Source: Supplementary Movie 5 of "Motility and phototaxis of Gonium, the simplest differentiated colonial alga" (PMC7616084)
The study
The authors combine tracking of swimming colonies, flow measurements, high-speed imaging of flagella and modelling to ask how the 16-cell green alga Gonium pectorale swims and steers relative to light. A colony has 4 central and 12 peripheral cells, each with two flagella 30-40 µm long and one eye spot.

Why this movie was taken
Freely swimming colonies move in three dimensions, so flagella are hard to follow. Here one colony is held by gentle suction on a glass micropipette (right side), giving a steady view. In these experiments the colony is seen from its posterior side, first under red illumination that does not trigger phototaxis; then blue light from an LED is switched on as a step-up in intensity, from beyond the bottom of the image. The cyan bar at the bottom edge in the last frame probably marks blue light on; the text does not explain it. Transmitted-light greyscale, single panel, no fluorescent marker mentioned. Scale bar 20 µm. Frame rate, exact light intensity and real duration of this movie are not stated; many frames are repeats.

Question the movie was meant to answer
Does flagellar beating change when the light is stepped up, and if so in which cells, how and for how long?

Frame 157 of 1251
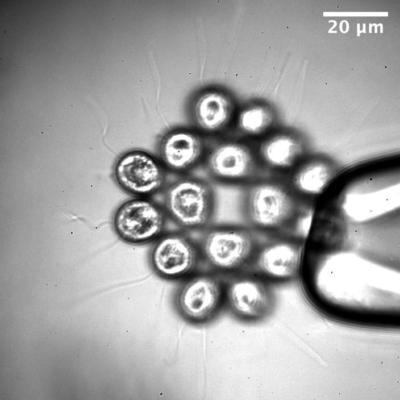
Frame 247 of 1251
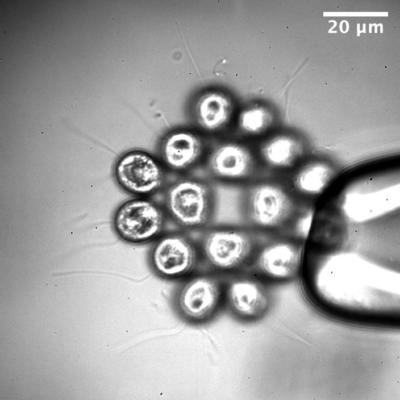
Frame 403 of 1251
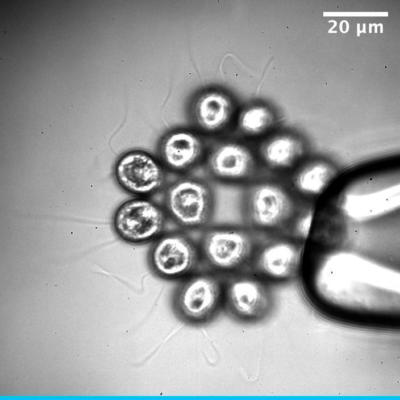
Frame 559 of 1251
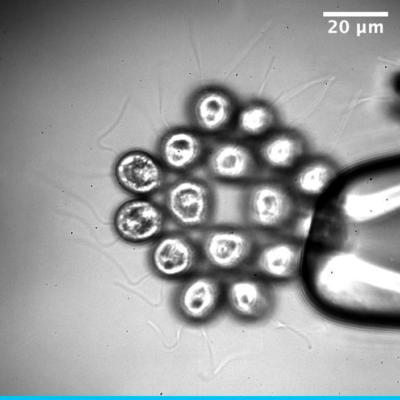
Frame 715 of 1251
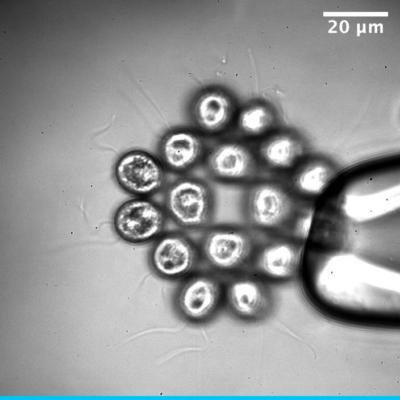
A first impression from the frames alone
Bright end-on spots become rare around the rim while strokes are slow, suggesting that beating flattens into the focal plane. In the contact sheets, bright dots or short hooked pieces at flagella are common under red light (for example frames 36, 72, 107, 179, 247). They are much scarcer in the samples from 286 to 571, with frames 464 and 559 as exceptions. They are seen again at 607 and 714 and often later (856, 865, 925, 943, 999, 1072, 1142, 1249). Over the same slow period, flagella mostly appear as long threads or in-plane kinks and hooks. The notes describe lost folds on the upper outer rim only. The lit-side cell beside the pipette, which could not be timed, shows the same tendency: its compact bright hook is seen at 107 and again from 856 on, while samples from 286 to 535 mostly show long or open shapes. The spots probably mark segments pointing along the line of sight, so their loss would mean a less three-dimensional stroke. In a free colony that would change the balance of thrust and spin as well as beat rate. The samples are few and stroke phase is uncontrolled, so this is a trend, not a measurement.

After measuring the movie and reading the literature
Light briefly changes flagellar stroke shape in Gonium
When blue light is switched on, flagella of at least three edge cells of one held Gonium colony stop folding back into compact, partly end-on shapes and instead show longer bends spread out in the image plane, returning to the old stroke about 400 frames later.

Gonium's rim cells row the colony around and forward. The source paper shows that a blue-light step briefly slows this rowing but could not measure stroke shape. The first reader noticed, from stills, that bright points on flagella become rare after light onset.

What cannot be settled comes first. One focal plane gives no depth, this colony saw one light step, and the only repeat is by eye.

The count confirms the drop. Bright points fall from 0.48 per frame under red light to 0.02-0.04 between frames 253 and 560, then return to 0.46-0.57; dark points fall too, and other thresholds agree. No comparably poor stretch occurs elsewhere.

The whole rim is not involved. Of five scorable places, three clearly lose their points with the light: 23 to 1, 17 to 2 and 12 to 0 events. A fourth, on the left, goes 11 to 0, but its last point came 63 frames before the light. The lit-side cell goes 12 to 10, not significant, though it is nearly silent until about frame 500. The lower-left rim had practically no points to lose.

Artefacts fit poorly. Cell sharpness hardly changes at light onset and the colony moves at most 0.56 pixel. Plain slowing would not change the share of frames with points.

Shape supports a stroke change. In unselected consecutive frames the upper-left outer flagellum is compact or partly end-on in about half of the frames before light and late in the movie, and in none of 16 frames at 301-346, when a long in-plane kink repeats every nine frames. Two neighbouring cells show longer hooks too, but compact pieces persist in a few frames, so the loss is not total. A second colony looks similar: long in-plane loops soon after light onset, compact strokes without light and again by about frame 245. Tracer beads prevented a count there, and projected flagellar length gave no clean support.

A transient change in stroke geometry in some rim cells is therefore well supported. That the stroke becomes flatter, rather than turned or less curled, is inference. Cause, thrust and spin are untested.

The paper mentions a possible waveform influence but assumes flagellar tilt is unaffected by light, and Figs 2, 8, 9 and 10 show setup, flow, frequency and response times only. The nearest known result is Volvox rousseletii, where light changes waveform and beat direction for 2-3 s. I found no description in Gonium. It is a new case of a known kind. The decisive test is two-plane or edge-on imaging through the light step.

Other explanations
1. Slower beating alone (about 0.08). Uniform slowing leaves the share of frames with spots unchanged, and motion blur would hide spots in fast, not slow, strokes. The upper-left outer beat goes only from about 6 to 9 frames (weak peaks; kink repeats every 9 frames), yet spots go 12 to 0 and the shape changes.
2. Focus shift or tilt (about 0.05). Cell sharpness from just before to just after light changes by about 3% or less; in-plane shift up to 0.56 px, about 0.17 um, relaxing by frame 650. It coincides with light onset, so a tiny tilt is not excluded, but it cannot plausibly make long kinks.
3. Passing object or brightness change (under 0.03). The large shadow arrives about 785, after recovery; bright and dark counts fall together.
4. Rotated beat plane, or a looser in-plane curl with no loss of out-of-plane motion (about 0.3). Still a light-linked stroke change; not excluded by this view.
5. Unrelated spontaneous episode (about 0.04). Fits LL, whose spots stop at 190, but three loci change at light onset and a second colony shows it after light.
6. Reader's sampling (under 0.01): refuted by the count.

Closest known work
Nearest: PMC2920248 (Volvox rousseletii, passages opened): a light stimulus changes waveform, frequency and beat direction for 2-3 s, then reverts. Same: transient light-triggered stroke change in volvocine cells. Differs: the effective stroke reverses, in a large spheroid; no reversal was established here. Left as new: the shape change in Gonium, seen in at least 3 cells of one colony and by eye in a second.
PMC7616084 (source, opened): same movie; frequency and flow fall and recover; waveform unmeasured, beta assumed constant.
PMC8547699 (Tetrabaena, passages opened): reviews beat-plane rotation by light in V. rousseletii and waveform conversion in Chlamydomonas photoshock; lists Gonium only as photoresponsive.
PMC7616094 (Chlamydomonas, passages opened): a light step changes cis and trans waveforms adaptively, analysed as planar curves.
PMC7617974 (Chlamydomonas, passages opened): persistent nonplanar beat; phototaxis modelled through force dominance; no light-induced flattening in passages read.

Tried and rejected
Whole-rim claim: rejected (3 clear loci of 5; lower-left untestable). Lit-side hook 'seen again from 856': wrong, spots return from about 505. Beat period by patch autocorrelation and spectra: weak peaks, two flagella per patch, 3-frame sampling. Skeleton length: no consistent rise, contaminated. Template matching: drifting baseline. PIV spot counts: beads swamp them, far-field at or above rim in most blocks; a stricter flash filter gave no clean contrast.

